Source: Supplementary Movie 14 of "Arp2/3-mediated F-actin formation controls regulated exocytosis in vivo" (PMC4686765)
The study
The authors film Drosophila third-instar larval salivary glands, dissected and cultured ex vivo, while they secrete. The secretory cells hold large granules (3-8 µm) filled with mucin-type cargo, which fuse with the apical membrane facing the gland lumen. The authors ask what the actin cytoskeleton does in this process, using live markers, drugs and RNAi.

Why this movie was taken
It is part of the drug experiments. A secreting gland was given latrunculin A (3 µM), a drug used to block actin polymerization, added to the medium immediately before imaging. It is the full imaging frame; Supplementary Movie 13 shows the same recording in closer view. Left panel, red: Lifeact-Ruby, which labels F-actin. Right panel, green: Zip-GFP, which labels non-muscle myosin II. Both panels show the same field by confocal microscopy. No untreated gland is shown. The printed clock runs from 00:00:00 to 00:13:20, read here as h:min:s. Scale bar 5 µm.

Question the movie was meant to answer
In a secreting gland exposed to latrunculin A, where are the F-actin and myosin signals, and how do they and the granules change over time, if at all?

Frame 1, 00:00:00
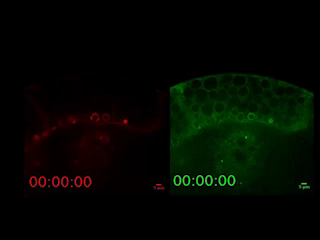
The secretory cells of this larval salivary gland form an epithelium, with their basal side along the curved outer edge and their apical membranes facing the lumen below. Their cytoplasm is packed with mucin granules, seen as dark, round areas that exclude Zip-GFP. From other work on this gland, a granule that fuses with the apical membrane acquires an F-actin coat and then myosin II, and actomyosin contraction helps squeeze the viscous cargo into the lumen. Latrunculin A sequesters actin monomers, so it should block new assembly while existing filaments disappear as they turn over. The experiment tests whether coats, myosin recruitment and granule shrinkage survive this.

At time zero, secretion appears to be under way. Lifeact marks the apical cortex faintly and surrounds a few granules beside it, whereas the deeper granules lack F-actin coats, as expected if they have not fused. Two neighbouring coated granules differ: one has a bright, patchy F-actin coat with weak Zip, the other a thinner F-actin ring with stronger Zip. They may be at different stages, or the drug may already be acting on them. A compact spot positive for both markers is probably a nearly collapsed granule. Fusion itself is inferred, since no cargo or membrane marker is shown.

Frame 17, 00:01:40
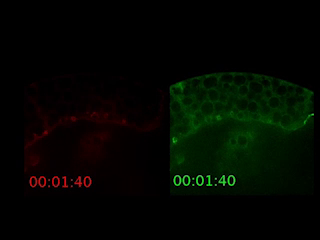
Latrunculin has not yet stopped the gland, and granules already coated with actin now meet different fates. The thinly coated, Zip-rich granule shrinks to a compact Lifeact spot by about 00:00:30, then loses most of both signals, so the pair at time zero probably did differ in stage. A granule farther along the apical surface shows a clear F-actin ring, then condenses as Zip rises by 00:01:40, consistent with actomyosin contraction. The patchily coated neighbour instead keeps roughly its size while its F-actin breaks into faint arcs and Zip stays weak, probably because filaments are lost without replacement. Bleaching may contribute, but the apical cortex keeps its F-actin signal better than these coats.

Myosin can still be recruited: Zip intensifies within about 30 seconds around a granule at the edge of the field, which then contracts slightly, and along one cell's apical-lateral border, without a matching Lifeact rise. The deeper granules remain uncoated.

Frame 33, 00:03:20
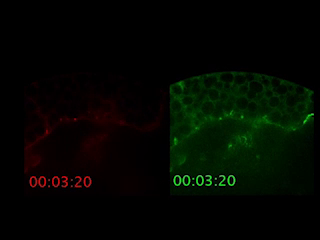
Myosin II and F-actin are now parting company: the gland loses filamentous coats while Zip builds up at the apical side. The patchily coated granule finally condenses. Its Lifeact arcs fade almost completely, yet from about 00:02:20 Zip gathers into a small ring within its former outline, and by 00:02:50 this has closed into a bright spot. Strong myosin recruitment comes very late here, since in untreated glands Zip follows F-actin by about 20 seconds on average (PMC10038153). A remnant of filaments was probably still enough to contract on.

At about 00:02:00 another granule near the apical surface gains a Zip ring with little matching Lifeact. This ring brightens by 00:02:10 and narrows to a compact spot by about 00:02:40 before blending into irregular streaks, so contraction may not need a visible coat. The small granule at the edge of the field likewise closes from a Zip ring into a solid spot.

From about 00:02:50, Zip also gathers into bright arcs and clumps around two granules in a patch of cytoplasm within the lumen region, probably an underlying cell, and along the apical cortex. Their dark outlines become smaller or obscured, but tissue movement through focus prevents reading this as secretion. Deeper granules remain large and uncoated.

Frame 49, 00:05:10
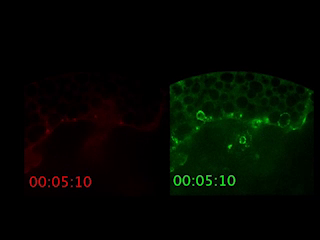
Myosin II is now assembling around individual granules without a visible actin coat. One granule beside the apical membrane gains a faint Zip ring by about 00:04:00, which brightens over the next minute while its diameter changes little. Near the right-hand cell border, a larger granule gains a thin, patchy Zip ring at about 00:05:00, still close to full size. Neither ring has a Lifeact counterpart, and only the faint apical cortex and a few fading spots remain. Both granules have probably just fused, and signals on the fused membrane, perhaps Rho–ROCK, may recruit myosin with few or undetectable filaments.

Persistence of the first ring without clear shrinkage hints that this myosin cannot squeeze effectively, though the interval is short. In the luminal patch, Zip arcs join into a small ring that then holds its size, so the breakup into streaks seen earlier is not every ring's fate. Lifeact haze in the apical cytoplasm may be probe released from lost filaments, or focus drift. Deeper granules remain uncoated.

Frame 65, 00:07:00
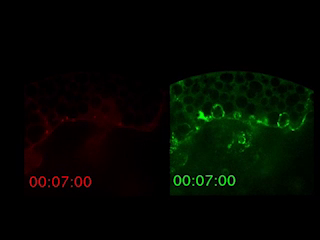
Myosin II keeps reaching fresh granules and can still reorganise around them, although no F-actin coat is detectable. Beside the first Zip-ringed granule, a full-sized neighbour gains a partial Zip arc by about 00:05:50, which grows into an uneven ring by 00:07:00 with little change in diameter and no Lifeact counterpart. This granule has probably just fused, so recruitment still works seven minutes into the drug.

The first ring meanwhile thickens inward, and between 00:06:00 and 00:06:30 its dark interior largely closes into a bright, irregular clump. This weakens my earlier hint that its myosin could not squeeze: residual filaments may have allowed contraction. The myosin network could instead have clumped over the membrane without expelling cargo, which no marker here reports. The granule near the right-hand border narrows only slightly as its Zip becomes patchier.

In the luminal patch, the Zip ring frays as puncta spread around it, so myosin organisation is unstable there. Deeper granules remain uncoated.

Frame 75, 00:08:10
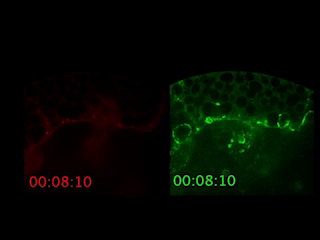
Myosin II can still encircle granules, but its shell no longer keeps neighbouring granules apart. By 00:07:20 the full-sized ringed granule has an uncoated granule pressed against each side. Between about 00:07:20 and 00:07:40 both Zip walls facing these neighbours open, leaving Zip as a compact cap on the basal side and a streak along the apical membrane. The two neighbours stay in place while the hazy space between them darkens toward their level by 00:08:10. The three compartments have probably begun to merge, a compound fusion that draws in granules which carried no coat of their own. Myosin may first have torn a filament-poor coat and exposed the membranes, or merging membranes may have swept the coat aside; no membrane marker distinguishes these. A focus shift alone is less likely, because the flanking granules do not move.

Most of the neighbouring Zip clump disperses too, leaving an apical knot. The dark space above its former site is the flanking granule already present there, so it does not show whether the clumped granule kept its cargo.

Farther left, a large granule's partial Zip arc becomes a nearly complete ring by 00:08:10 at unchanged diameter, without a distinct Lifeact coat. Recruitment therefore persists, while most deeper granules remain separate and uncoated.

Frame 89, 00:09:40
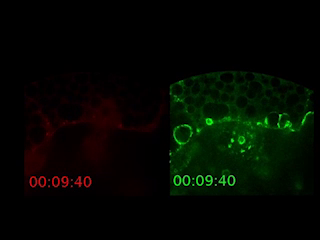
Granules are now coalescing into one large compartment, while myosin II elsewhere forms more complete shells that do not squeeze. The Zip cap fades by about 00:08:40. The last haze separating the ringed granule from its two neighbours sinks to the level of their interiors by about 00:09:00, and their indented outline smooths into one oval more than 20 µm wide with little Zip. Lifeact is excluded from the same oval, so this is best explained by compound fusion. Such events are rare in untreated glands (PMC10501449), and cargo-labelled glands given latrunculin in this study also form giant compartments that keep their cargo. Cargo is therefore probably retained here too.

The large granule at the left edge closes its patchy Zip ring into a smooth, continuous one by 00:09:40, with almost no change in diameter and no distinct Lifeact coat. Gaps in the myosin therefore do not explain its failure to shrink; its motors probably lack enough filaments to pull on. At roughly 17 µm it is about twice the size of the largest usual granules, so it may itself be a merged product, and so large a compartment would also be harder to squeeze.

The apical knot rounds into a small, bright ring. Near the right-hand border, a granule adjoining the earlier ring gains a Zip arc late in the interval, so recruitment continues.

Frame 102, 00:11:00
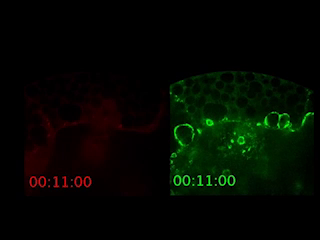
Myosin II continues to gather on granules near the apical membrane, but still without emptying them. By the right-hand border, the late Zip arc extends around its granule, so it and its neighbour become two nearly complete shells pressed against a shared bright wall. Both keep close to their earlier size, about 15 and 12 µm across, and neither gains a distinct Lifeact coat.

The large granule at the left edge enlarges instead of shrinking: its diameter grows by about a tenth between 00:09:40 and 00:11:00. Its shell becomes pear-shaped, tapering toward the lumen, while Zip on its lumen-facing side thins into patches, so the smooth, continuous shell was only a passing state. Cargo hydration, membrane gained from another granule, or a wider section coming into focus could each explain the growth. Whichever holds, the myosin on this compartment is not winning against the load inside it, and uneven tension may be what deforms it.

Small Zip rings also become clearer along the left edge from about 00:10:00; they may be collapsed remnants or tangential slices of larger granules. The merged oval becomes shorter and rounder, as one coalesced compartment would, with little Zip and no sign of collapse. Deeper granules remain uncoated.

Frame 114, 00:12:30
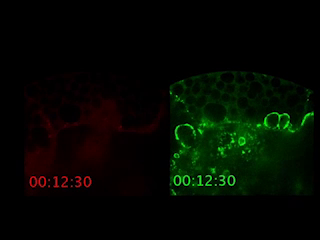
Myosin II is still reaching new granule surfaces after twelve minutes in latrunculin, but its assemblies vary widely in how long they last. In the luminal patch, Zip puncta appear from about 00:11:40 and by 00:12:30 outline a dark, granule-sized area beside the older small ring. This could be a newly fused granule, although a granule moving into focus would look similar. Its myosin forms separate clusters, as expected if few filaments remain to link them.

The small apical ring fades from about 00:11:40 and by 00:12:30 has dispersed into haze and puncta, so even compact myosin structures can disassemble, unless this one drifted out of focus. At the left edge, the large granule's shell breaks into dots on its lumen-facing side while its basal arc stays bright; the granule remains wide. The paired shells near the right-hand border also hold their size, so sustained myosin alone still does not empty them. Lifeact shows no new coats, and deeper granules remain uncoated.

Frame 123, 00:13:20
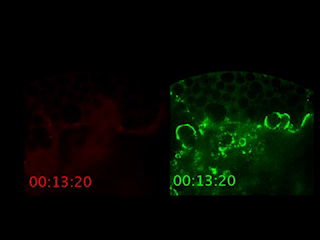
Myosin II remains active but disorganised to the end of the recording, and the barrier between two neighbouring shells now gives way. In the paired granules near the right-hand border, the shared Zip wall is intact until about 00:12:50, thins by 00:13:00 and then opens. By 00:13:20 it is interrupted at mid-height, leaving irregular arcs around two dark interiors that keep a similar combined width. As with the three granules that lost their walls around 00:07:30, the two compartments are probably starting to merge. Zip does not report the membrane, so myosin may instead have torn only its own filament-poor coat, and the movie ends before the outlines could round into one.

The left-edge granule also stays wide, its basal arc intact and its lumen-facing side still dotted. In the luminal patch, the dotted Zip outline persists while clumps beside it brighten, so myosin there clusters without closing around the granule.

Lifeact shows no new coats, and deeper granules remain uncoated. Overall, myosin recruitment outlasted detectable F-actin coats, but later shells neither shrank their granules clearly nor kept them from neighbours. Without an untreated gland or cargo marker here, the link to failed expulsion remains an inference.

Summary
In other work on this gland, fused mucin granules acquire F-actin and then myosin II, whose contraction helps squeeze cargo into the lumen. Here, some granules already carried Lifeact coats at 00:00:00. One with strong Zip shrank to a spot by about 00:00:30 and another condensed by 00:01:40. A patchily coated neighbour kept its size until Zip gathered on it, then condensed by 00:02:50. By 00:03:20 granule coats were largely gone, leaving a faint apical cortex and a few spots, probably because filaments turned over without replacement.

Zip still arrived, ringing granules near the apical membrane from about 00:02:00 and 00:04:00 onward. Smaller early rings narrowed or clumped inward. Larger, later ones did not: a full-sized ring lost both side walls by 00:07:40 and apparently merged with two uncoated neighbours into one wide oval by about 00:09:00. Large shells at the left edge (from 00:08:10) and right-hand border (by 00:11:00) stayed wide; the left-edge one grew by about a tenth, and the wall between the right-hand pair opened by 00:13:20. Myosin probably lacked a filament network able to transmit force evenly or to keep granules apart. Most deeper granules stayed uncoated.

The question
F-actin starts on a few granules and the apical cortex (00:00:00), loses its granule coats by about 00:03:20, and forms no distinct new ones. Myosin II does the reverse: it builds up along the apical side and around successive granules (00:08:10, 00:11:00), then fragments (00:13:20). Early coated granules shrink, whereas later Zip-ringed granules mostly stay wide, and some appear to merge.

The movie answers the localisation question clearly, within Lifeact's sensitivity. Lifeact in the apical cytoplasm rises while coats fade, so bleaching alone cannot explain their loss; released probe fits, though focus drift may contribute. It answers the functional question only partly: no cargo or membrane marker reports fusion or expulsion, and no untreated gland is shown. Companion recordings help. In an untreated gland, a smooth Lifeact coat precedes Zip by about 15 seconds and the granule shrinks over about two minutes; in a cargo-labelled gland given latrunculin, granules keep their cargo and merge into giant compartments.

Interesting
Zip encircles granules without detectable Lifeact coats (00:08:10–00:11:00). Signals on the fused membrane, perhaps Rho–Rok, may recruit it: in dividing Drosophila S2 cells, myosin II reaches the equatorial cortex independently of F-actin but needs Rho1 and Rok (PMC1762308). The mismatch is clear, the absence of filaments uncertain. Phalloidin staining of fixed glands, a Rho sensor and Rok inhibition would test this.

Three granules appear to become one after the middle one loses its Zip walls (00:07:30–00:09:00), and the right-hand pair may be starting the same (00:13:20). Compound exocytosis is rare in untreated glands (PMC10501449), so the actin coat may normally prevent granule-to-granule fusion. I am fairly confident of the first merger, less so of the second. What opens the wall is unknown: myosin tearing the coat, or membranes merging first. A membrane marker with Zip in three dimensions, with and without Rok inhibition, could tell these apart.

Zip at the right-hand apical-lateral border brightens until about 00:04:20, fades strongly by about 00:06:00, then returns and stays bright to 00:13:20, with little matching change in Lifeact. Myosin there may be pulsing, or the border may have left and re-entered focus. The dip is clear, the cause speculative. Imaging the border in three dimensions with a membrane marker would separate them.

